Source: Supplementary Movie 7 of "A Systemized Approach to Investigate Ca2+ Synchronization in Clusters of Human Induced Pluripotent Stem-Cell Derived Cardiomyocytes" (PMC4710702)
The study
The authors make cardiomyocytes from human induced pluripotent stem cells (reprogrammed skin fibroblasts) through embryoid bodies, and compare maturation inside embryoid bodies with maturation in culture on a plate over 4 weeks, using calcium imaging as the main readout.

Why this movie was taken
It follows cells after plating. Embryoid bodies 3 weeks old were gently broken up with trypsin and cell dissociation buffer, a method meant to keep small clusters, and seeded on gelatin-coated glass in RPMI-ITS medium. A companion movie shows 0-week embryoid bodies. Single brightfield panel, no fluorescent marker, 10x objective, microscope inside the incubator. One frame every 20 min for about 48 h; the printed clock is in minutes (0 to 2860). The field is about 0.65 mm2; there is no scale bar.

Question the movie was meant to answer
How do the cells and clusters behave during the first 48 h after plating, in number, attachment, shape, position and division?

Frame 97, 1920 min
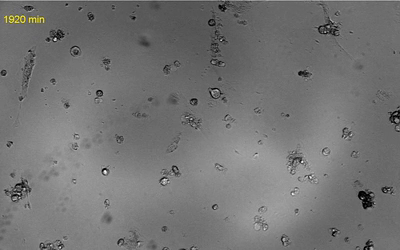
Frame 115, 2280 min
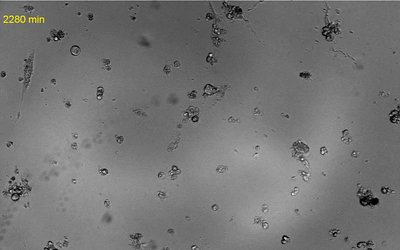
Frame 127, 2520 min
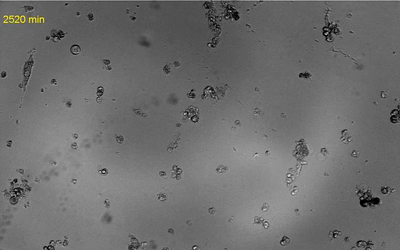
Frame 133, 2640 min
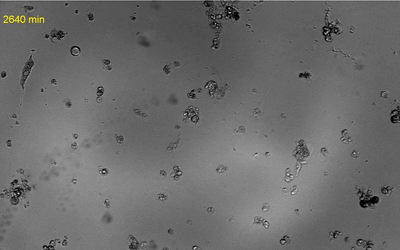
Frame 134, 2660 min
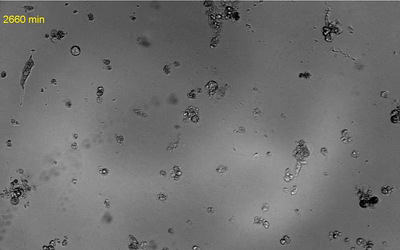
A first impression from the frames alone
A small tethered group of cells turns almost a full circle in one sense. Seen: between 1960 and 2280 min the arm passes from lower right, over the top, down the left side and back beneath the hub, about 310 degrees and counterclockwise as displayed. The hub's texture turns too in the later part, and the hub shifts slightly, so the pivot is not a fixed point. Known: small epithelial clusters can keep one sense of rotation. Inference: crawling cells in the hub, the arm or both generate a persistent torque in a mixed, loosely attached cluster. This is a single case, and the displayed sense may be mirrored.

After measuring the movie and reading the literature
A small heart-cell cluster turns once, then stops
In a dish of stem-cell-derived heart cells, one small clump (one event in one film) turned steadily in one direction for about five hours, sweeping an attached arm of cells through most of a circle, and then stopped, while most nearby cells stayed in place.

What makes this cluster turn cannot be tested in this film: there is no marker, no force map and no perturbation, and it is one event. What can be tested is whether it turns, and it does.

Late in the recording a small ragged cluster at lower right, with a chain of mostly rounded cells hanging from it, turns on the spot. The arm can be followed in all 17 frames from lower right, over the top, down the left side and back below the hub. Its tip sweeps 316 degrees counterclockwise as displayed in 320 minutes; no step exceeds 41 degrees, so 20-minute sampling does not confuse the sense. The hub's own texture turns the same way. Sixteen of sixteen frame-to-frame registrations are positive, forward and backward, as are all two-frame checks. The size is less certain: estimates run from 168 to 316 degrees. Most lie below the arm's value, so the arm may also have swung on the hub, and a fully rigid turn is not shown. A round cell on the far side is carried along. The cluster then stays still for the last ten hours.

Drift is negligible. Of 30 neighbours, 23 barely move; the seven that move do not circulate round the hub while the arm covers 174 degrees. Two of them do drift toward the hub, and tracking of one fails once the arm reaches it. Flow is unlikely but local weak flow is not strictly excluded.

The cluster had crawled about 90 micrometres earlier, and the tip speed of about one micrometre a minute suits crawling. I infer that crawling cells in the hub drive the turn; a crawling cell in the arm is the main rival. The upper pointed attachment vanishes as the turn becomes fastest. That is one coincidence, and the turn had already begun.

Only 1 of 208 overlapping windows in this film and its 0-week companion reaches 200 degrees. The runner-up is a tumbling pair. The companion has a partial turn of 120 degrees in the opposite sense, so nothing supports a fixed handedness, and 'persistent' means one turn that began and ended.

The paper mentions shape change and migration only. Unconfined epithelial clusters are already known to rotate in either sense (PMC9943890). What remains new is a single instance in a cardiac-lineage culture, from cells whose identity was not marked. Finer sampling across many fields would be the next step.

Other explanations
1. A live elongated cell in the arm walks round and drags the hub, or arm and hub both pull: about 20%. Not separable at this resolution; the arm's somewhat larger turn fits it. Against: the tip cells look rounded.
2. Passive elastic recoil after an anchor breaks: about 10%. For: speed-up when the apex attachment disappears. Against: turning began at f97-101, and after f103 it continues for over 3 h through more than half a turn.
3. Medium flow: about 4%. Against: 23 of 30 neighbours nearly fixed, the seven movers do not circulate before contact. For: two loose bodies drift in from upper left; a weak local flow on loosely held objects is not strictly excluded.
4. Arm dismantled and replaced: about 3% as a full explanation. Tip group followed in all 17 frames; hub turn is independent. The strand does change shape and appears to pick up a loose body at about f108 (by eye).
5. Intrinsic cell chirality: not supported; n = 1, and the other movie holds an opposite partial turn.
Other or undecidable: about 3%.

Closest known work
Nearest opened: PMC9943890 (passages): T84 epithelial clusters on unpatterned dishes rotate like a disc, one sense per cluster, clockwise and anticlockwise equally likely, with outer cells suggested to drag inner ones. Same: unconfined cluster, one sense maintained. Differs: cohesive proliferating epithelium, many clusters; here one ragged cluster with an arm, one turn then arrest. What is left as new: only a single instance in a culture of dissociated cardiac-lineage cells.
PMC5382290 (passages): Drosophila border-cell clusters have running and rotating modes. Same: a migrating cluster that can rotate. Differs: in vivo, 3D.
PMC6904747 (keyword only): reference list contains Tate 2015, 'Rotation is the primary motion of paired human epidermal keratinocytes' (title only; not read).
PMC5428844 (abstract and keyword only): human ES cell pairs move as a diffusive random walk; no rotation passage found.
Searches for cardiomyocyte or pluripotent-cell cluster rotation found no such report; this is a limited word search.

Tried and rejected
Segmentation by local texture failed because the illumination edge merged with the cluster. Scan for other rotators: 105 windows here, 103 in Video 6, overlapping and not independent; median absolute turn 30 deg in both, 95th percentile 131 and 119. 1 of 208 reaches 200 deg: this hub (270). Runner-up at 198 deg is a fast-tumbling pair of round cells, so turning of carried bodies is not unique, though it is not a clean cluster turn by eye. Single-step tracks are noisy, so slow or small rotators could be missed. No probability is quoted from the run of same-sign steps, because the case was selected and steps are correlated. Circulating flow was tested on the seven moving neighbours and not found before contact. Rigid hub-arm rotation was tested against the spread of hub estimates and left unproven.

